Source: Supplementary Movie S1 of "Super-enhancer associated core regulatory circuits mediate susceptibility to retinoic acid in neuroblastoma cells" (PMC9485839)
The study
The authors treat human neuroblastoma cell lines with all-trans-retinoic acid (ATRA), a drug used to push these tumour cells towards a neuronal state, then remove it. They compare cell morphology, H3K27ac-marked super-enhancers and gene expression in control, treated and withdrawn cells.

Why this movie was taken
It follows living SK-N-BE(2)C (BE2C) cells, a MYCN-amplified adrenergic line, after ATRA withdrawal. Cells had been given 10 µM ATRA for 10 days with serum lowered gradually to 1%; for withdrawal, the medium was changed to ATRA-free DMEM/F12 with 10% serum, and cells were grown for 96 h. Single panel, greyscale transmitted-light time-lapse with no fluorescent marker. Printed scale bar 300 µm; field 1.70 x 1.27 mm. 27 frames; no clock is printed, and the frame interval and filmed duration are not stated.

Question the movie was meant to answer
What happens to the shape, processes and number of the cells after ATRA is removed?

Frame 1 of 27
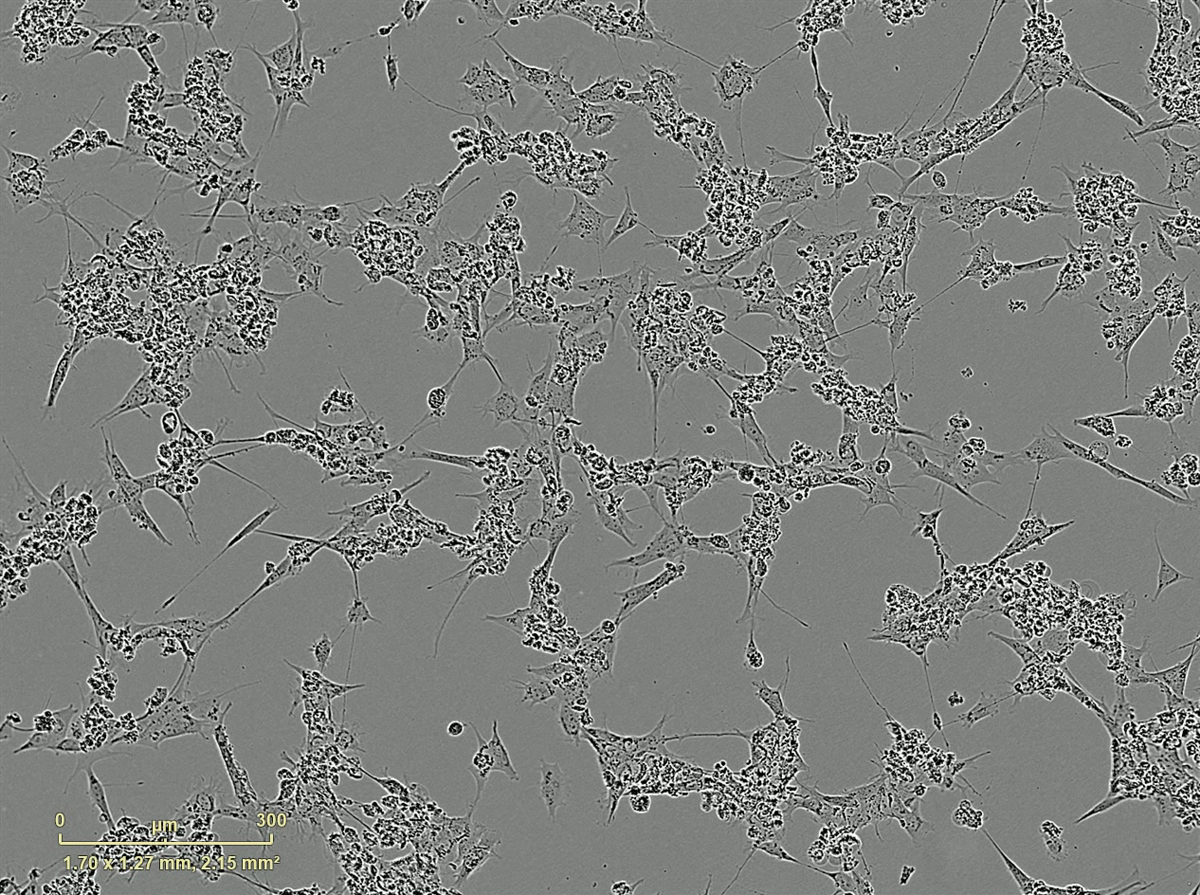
These are human neuroblastoma cells, probably BE2C, sympathetic-lineage tumour cells whose amplified MYCN drives proliferation. ATRA enters such cells and binds RAR/RXR receptors on DNA, exchanging corepressors for coactivators; in other work on neuroblastoma this lowers MYCN, slows the cell cycle and promotes microtubule- and actin-based neurite growth. Withdrawal takes away the ligand, while the return to 10% serum restores growth factors. The experiment therefore asks whether the neuronal-like state is held by the cells' own chromatin and gene network or depends on continued ATRA, though the serum change is a second possible cause of any regrowth.

At the start the culture still looks ATRA-conditioned. Cells gather into clumps joined by strands of elongated cells, and spindle-shaped or flattened cells at their edges send out thin, tapering processes, some about 100 µm or longer, across bare substrate or toward neighbouring clumps. Adhesion between cells and tension along the strands probably shape this network. Many small, rounded, refractile bodies sit on the clumps; they could be loosely attached, dividing or dying cells, or debris, and transmitted light alone cannot separate these. The wide cell-free areas leave room in which regrowth or spreading would show.

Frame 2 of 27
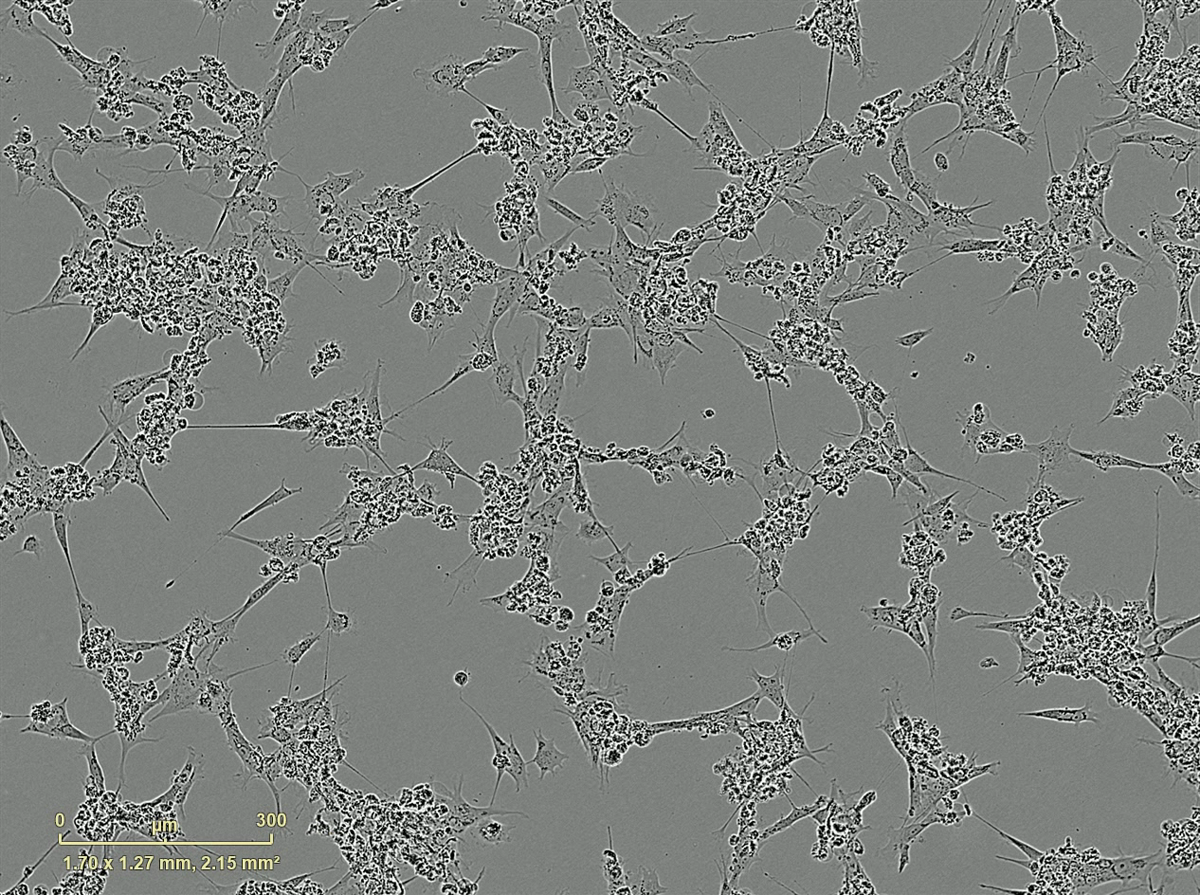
The culture is remodelling its network rather than visibly expanding: cells pull together into tighter clumps while the links between clumps are drawn out. One loose chain of cells has gathered into a compact cluster, and its connection to the neighbouring aggregate has become a straight, thin cable, lengthening from roughly 80 to 130 µm. A short, thick bridge nearby has thinned and stretched in the same way, and a small cell island, already detached before, is left farther from its neighbours. Straightening and thinning suggest tension, probably from actomyosin contraction and cell migration working against cadherin- or NCAM-type adhesions, although active process growth could add length.

Many edge cells keep long, tapering processes, and the bare areas remain open, so neither loss of the neurite-bearing shape nor clear growth in cell number is evident yet. In other work on SH-SY5Y neuroblastoma cells, ATRA strongly induces CYP26A1, the enzyme that degrades it (PMC2361877), so the drug may fade quickly, whereas cytoskeleton and chromatin states can outlast it. That lag could explain the persistence here, but the unknown frame interval prevents a test.

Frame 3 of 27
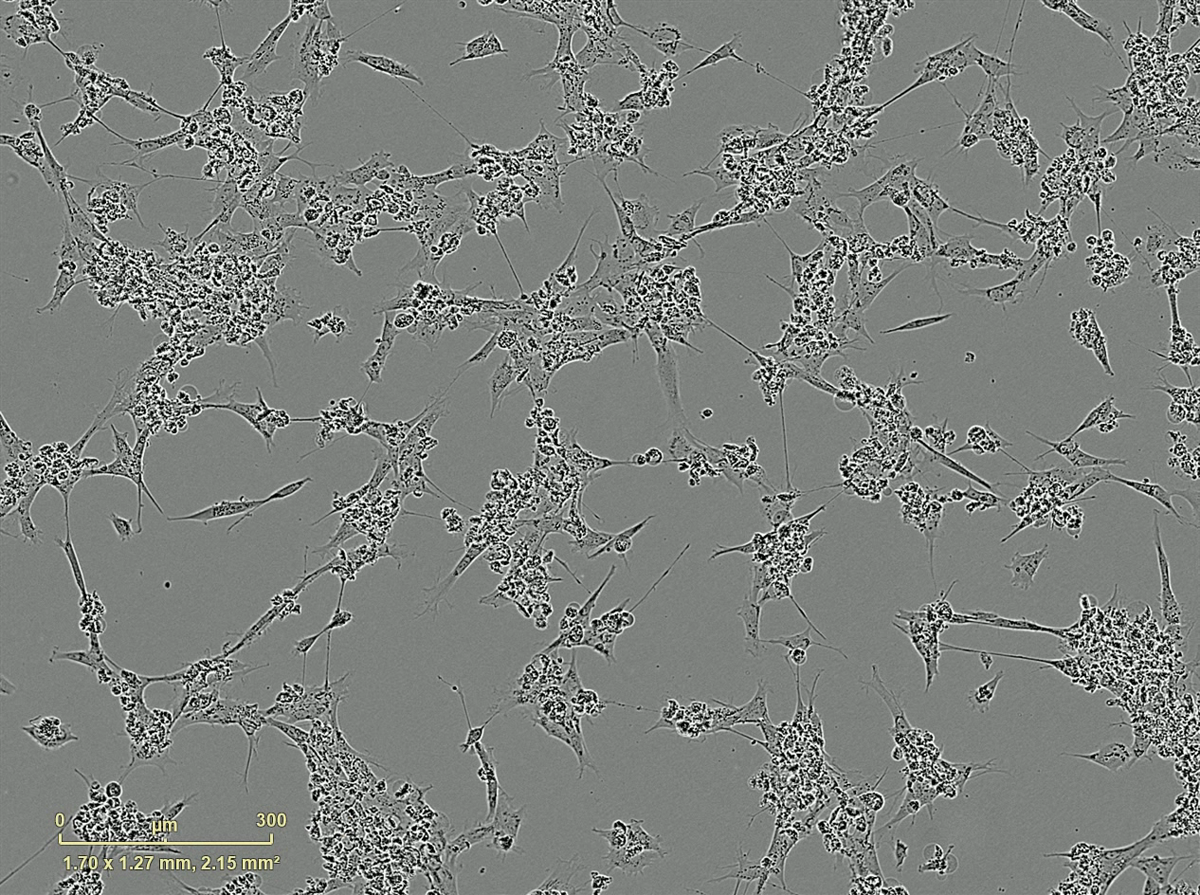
The network is exchanging its links: cells break some connections and make others, so the cables are temporary. The straight cable described earlier now carries a flattened, branched cell body along much of its length, leaving only about 40-50 µm of bare thread. A cell has probably migrated along it, as neuroblastoma cells and neuroblasts do along neighbours' processes in other work. Farther down, the thick bridge between two clumps has failed along most of its width: its cells have gathered into a small clump on one side, and a single fine thread about 80 µm long now spans the gap, consistent with tension exceeding most of the adhesion. Elsewhere, two long, nearly parallel processes now tie a small cluster to a dense aggregate.

In the upper network, neighbouring clumps have merged into a band with flat cells showing between them, which suggests substrate spreading alongside contraction. Spindle cells and long neurite-like processes persist and bare areas remain, so shape reversion and clear growth in number are still not evident. Rearrangement exceeds cell spacing, so individual cells mostly cannot be followed.

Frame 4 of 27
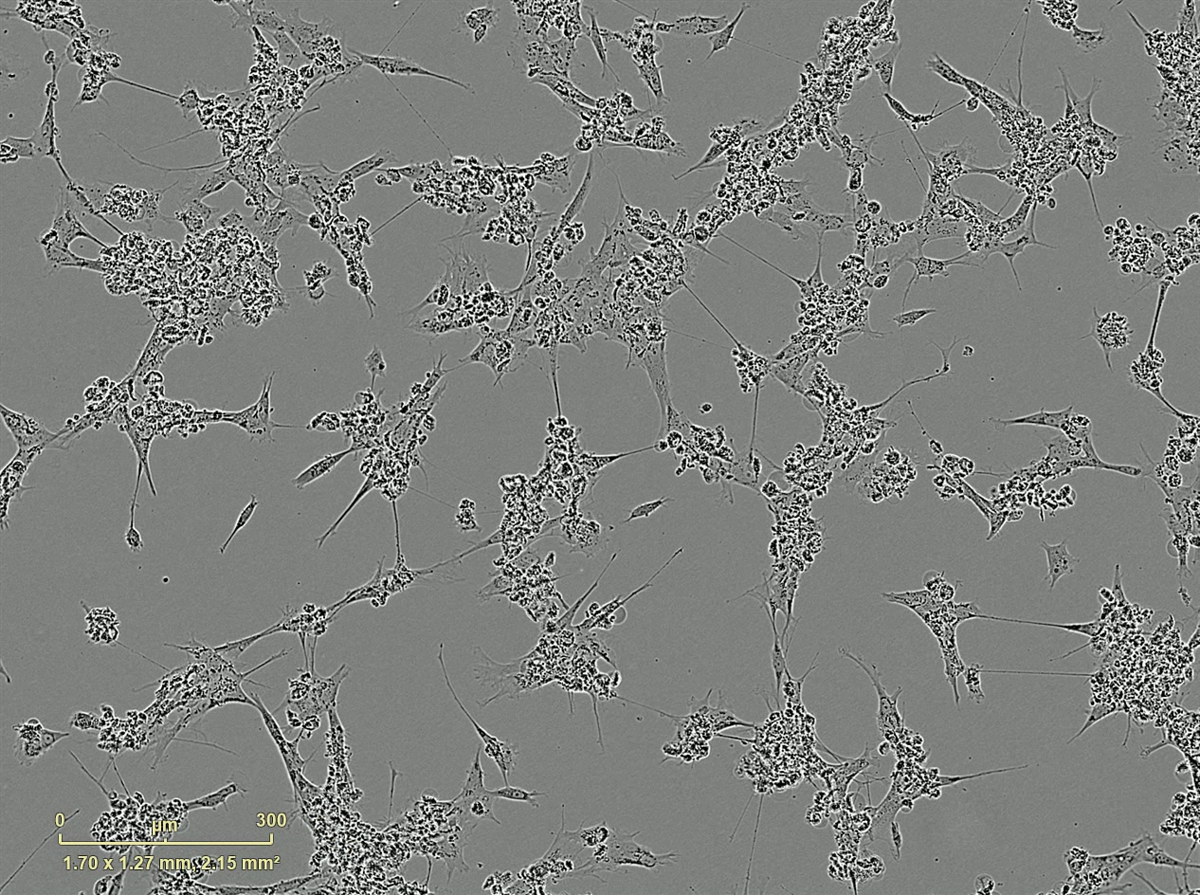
The network keeps turning over, and the cells are still mobile as well as contractile. The upper band that had just merged has parted again into two clumps joined by a taut thread about 80 µm long, so that merger was temporary. Below it, a small cluster and its larger neighbour have drawn into one compact aggregate, and their former broad link to the lower strand is now a single straight cable. Cohesion within clumps therefore appears to outlast the links between them, probably because many adhesions share the load inside a clump while a few processes carry it between clumps.

Two touching spindle cells have separated. One remains alone and the other has probably joined the nearby aggregate, although the frame spacing leaves identity uncertain. Elsewhere a clump fans a flat, ruffled margin onto bare substrate, consistent with actin-driven spreading. Long processes persist, and neither net growth nor a return to a less neuronal shape is clear.

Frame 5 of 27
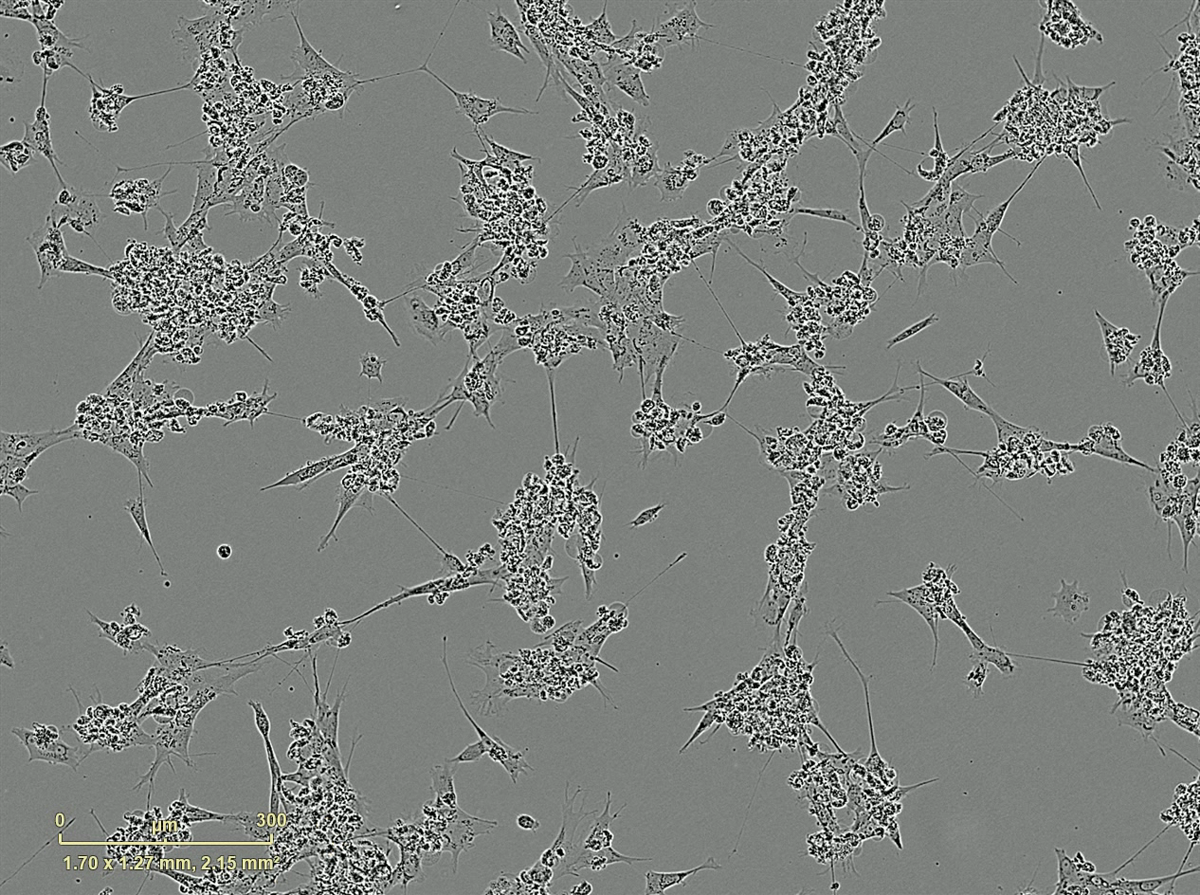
Some cells are now rounding up, the first candidate sign in this movie of division. The isolated spindle cell left on bare substrate has become a compact, refractile sphere near one end of its former position, and another smooth sphere now lies beside the small group near the lower edge. Mitotic cells round by dismantling focal adhesions and stiffening their actomyosin cortex, but detachment or early death looks similar; two daughters respreading would favour mitosis.

The network meanwhile keeps pulling and moving. A cable below the central-left clump has swung and lengthened from about 80 to 125 µm as its lower anchor shifted toward a dense aggregate, so its length here probably reflects dragging as much as outgrowth. The broad upper band has drawn into a compact, reoriented clump, close to its lower neighbour again. On the far side, the two processes that tied a small cluster to a dense aggregate have been reduced to one. Cells now cover about 46% of the field, down from about 57% in the first frame, so the culture has compacted or lost loosely attached cells rather than grown. Neurite-bearing cells persist.

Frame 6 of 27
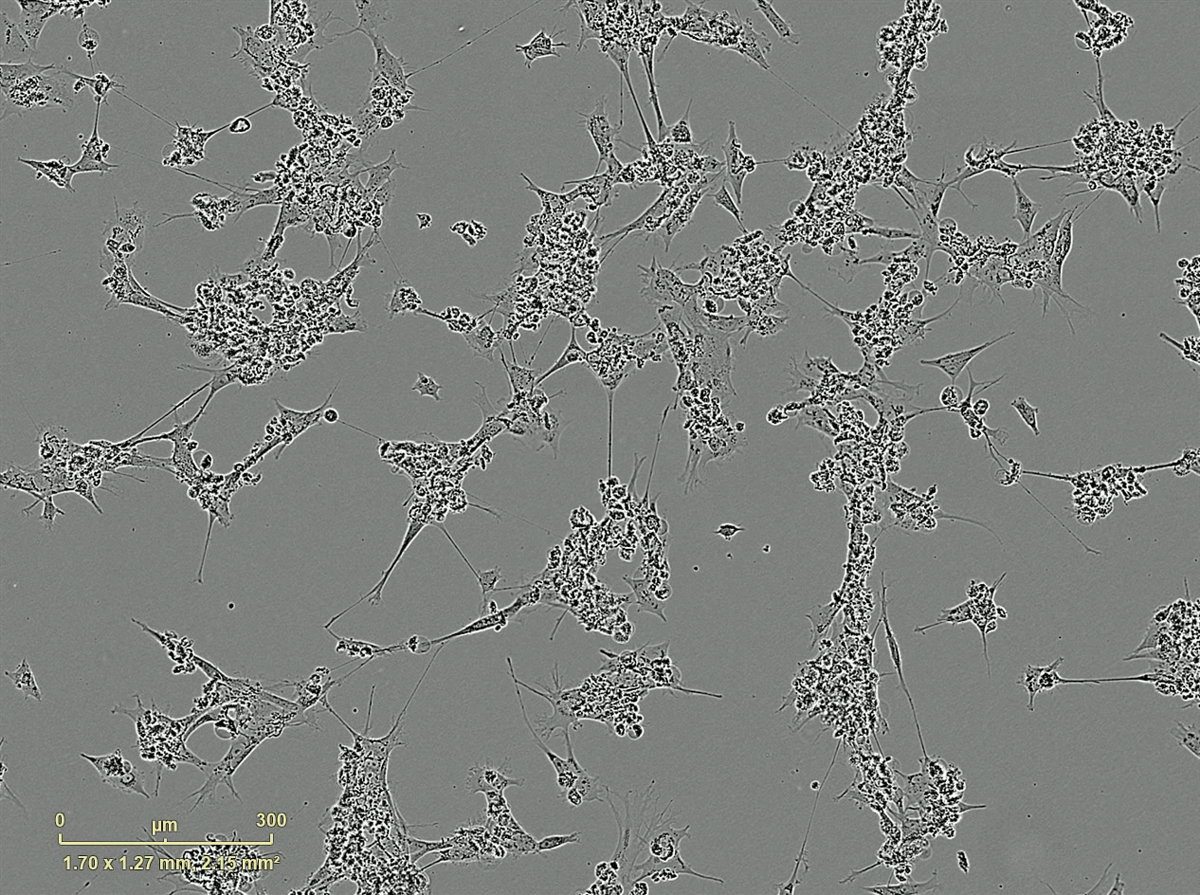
The cells keep swapping cohesion for tension, and processes appear and disappear within one frame interval. The whole field has shifted about 90 µm, so I count only changes relative to neighbours. By that measure the central cable has stayed near 125 µm, while the continuous strand above it has parted into two groups held by taut, parallel processes. A cluster that hung below the flat cell sheet on narrow links has been drawn up against it, and the vertical strand has joined the aggregate below. Probably actomyosin pulling and cell migration act together.

The aggregate at the cable's foot now bears a process over 100 µm long with a thickened, free tip. Microtubule-supported outgrowth is plausible, but it could be a fibre left by a departing cell.

The isolated sphere is gone without an evident daughter pair, so division there is unsupported; detachment or death fits better. Neuronal-like shapes persist, with no clear net growth.

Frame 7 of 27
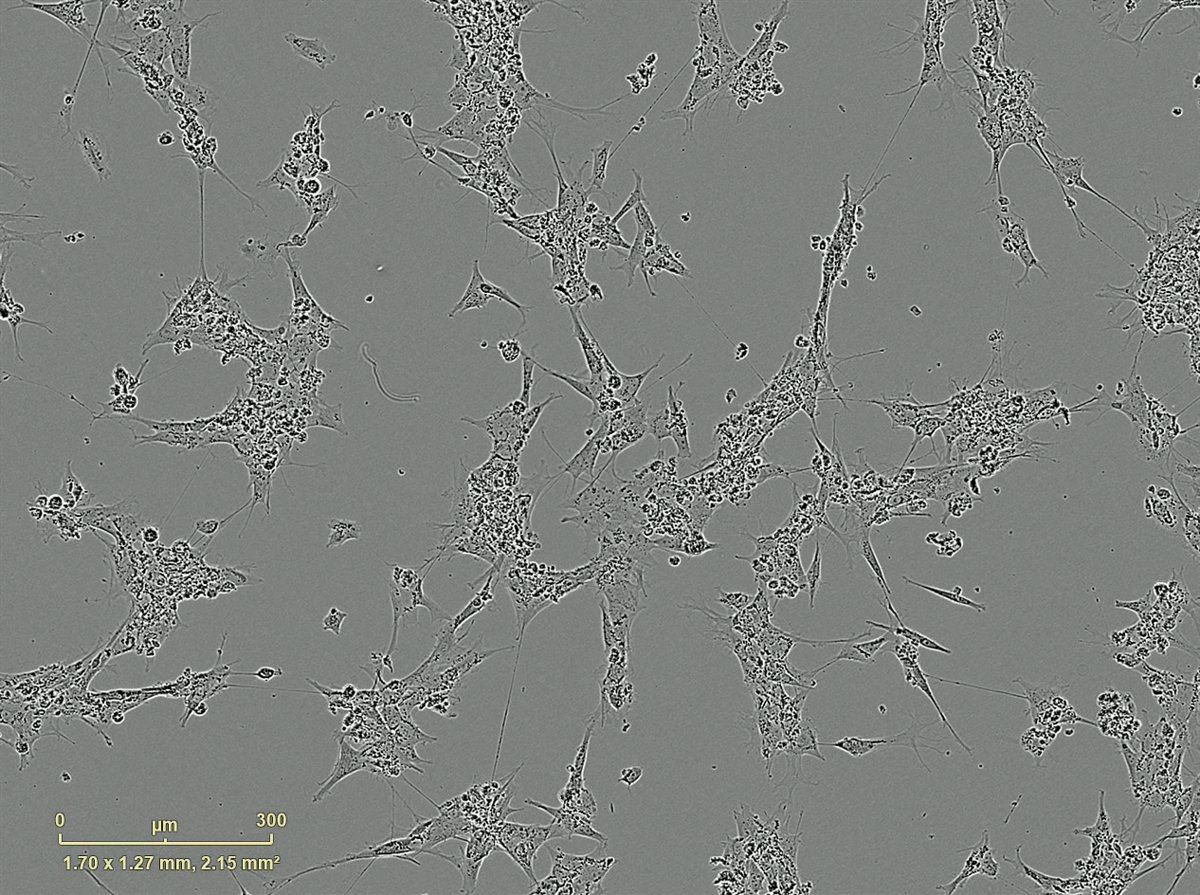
The clumps flatten abruptly, and their cells begin to spread against the substrate. The field has moved about 350 µm across the culture, so I compare only regions present in both frames and cannot compare total number. The dense, refractile aggregate at the foot of the central cable is now a low, star-shaped group with broad flat cells at its edges, and fewer rounded bodies sit on many clumps. Renewed integrin adhesion and actin-driven spreading in 10% serum is plausible, but the cover of the shared region has not risen (about 44%, against 49% before), so loss of loose cells during handling probably explains part of the flattening; a focus change could exaggerate it.

Tension persists: the central cable has lengthened from about 125 to 215 µm, the long vertical strand has parted, and the thick strand above it has been drawn narrow. Meanwhile the clump beside the flat sheet has joined that strand's lower part, forming a continuous diagonal band. Long, tapering processes remain, so individual cells look flatter without losing neurite-like shape, and growth in number is still unproven.

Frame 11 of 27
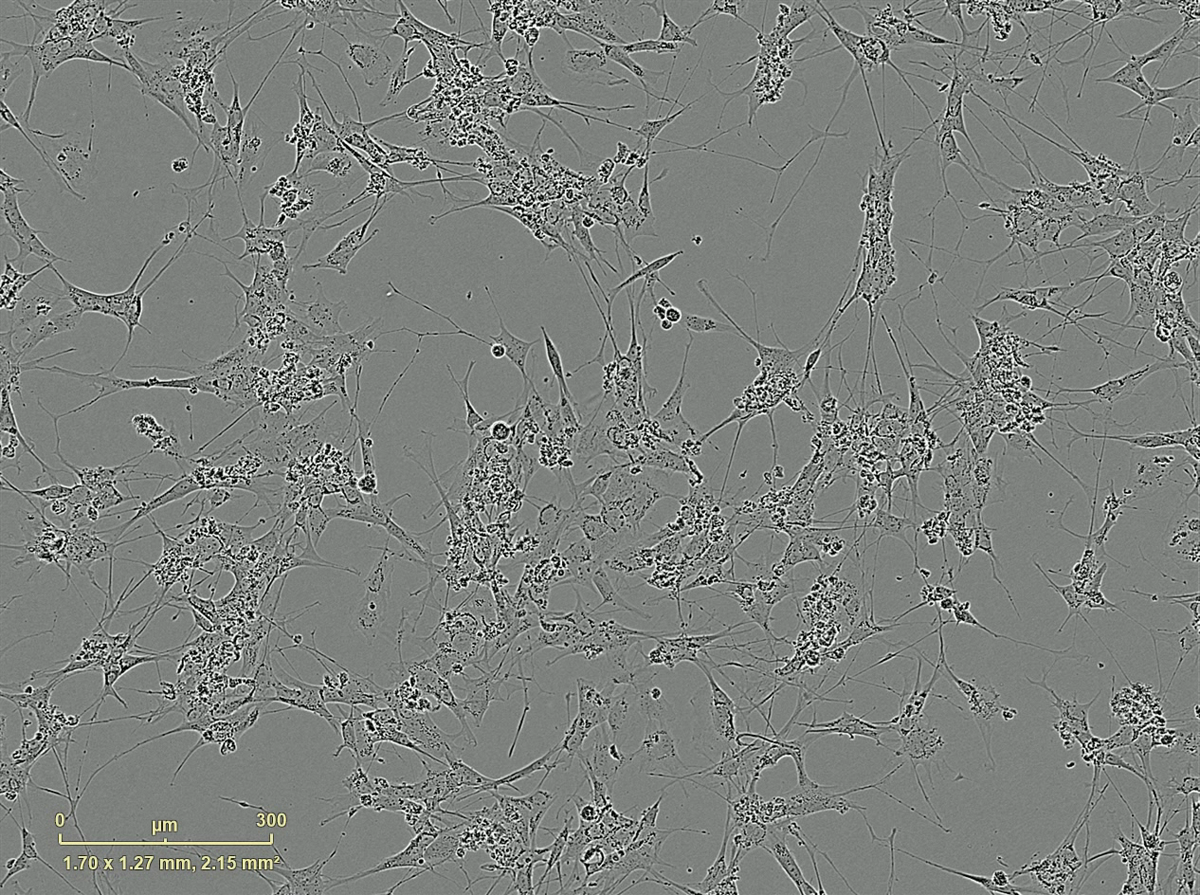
The cells are now leaving the clumps and extending many more processes, so a sparse set of aggregates joined by a few cables is becoming a mesh. Fine processes, many well over 100 µm long, radiate from most groups. Some curve, branch or end freely on bare substrate, which favours active, microtubule-supported outgrowth over the simple stretching that explained the earlier straight cables. The long vertical strand has separated from the diagonal band and is now held by a fan of fine processes.

Flat and spindle-shaped cells spread around looser clumps, and those along the lower left have bridged to the central group, narrowing the bare space between them. Emigration probably contributes, perhaps with division, but crowding prevents a count and large smooth spheres remain ambiguous.

Withdrawal has therefore not erased the neurite-like shape. In other neuroblastoma work, serum lipids can retract neurites through RhoA; persistent ATRA-induced gene expression is one possible reason that does not dominate here.

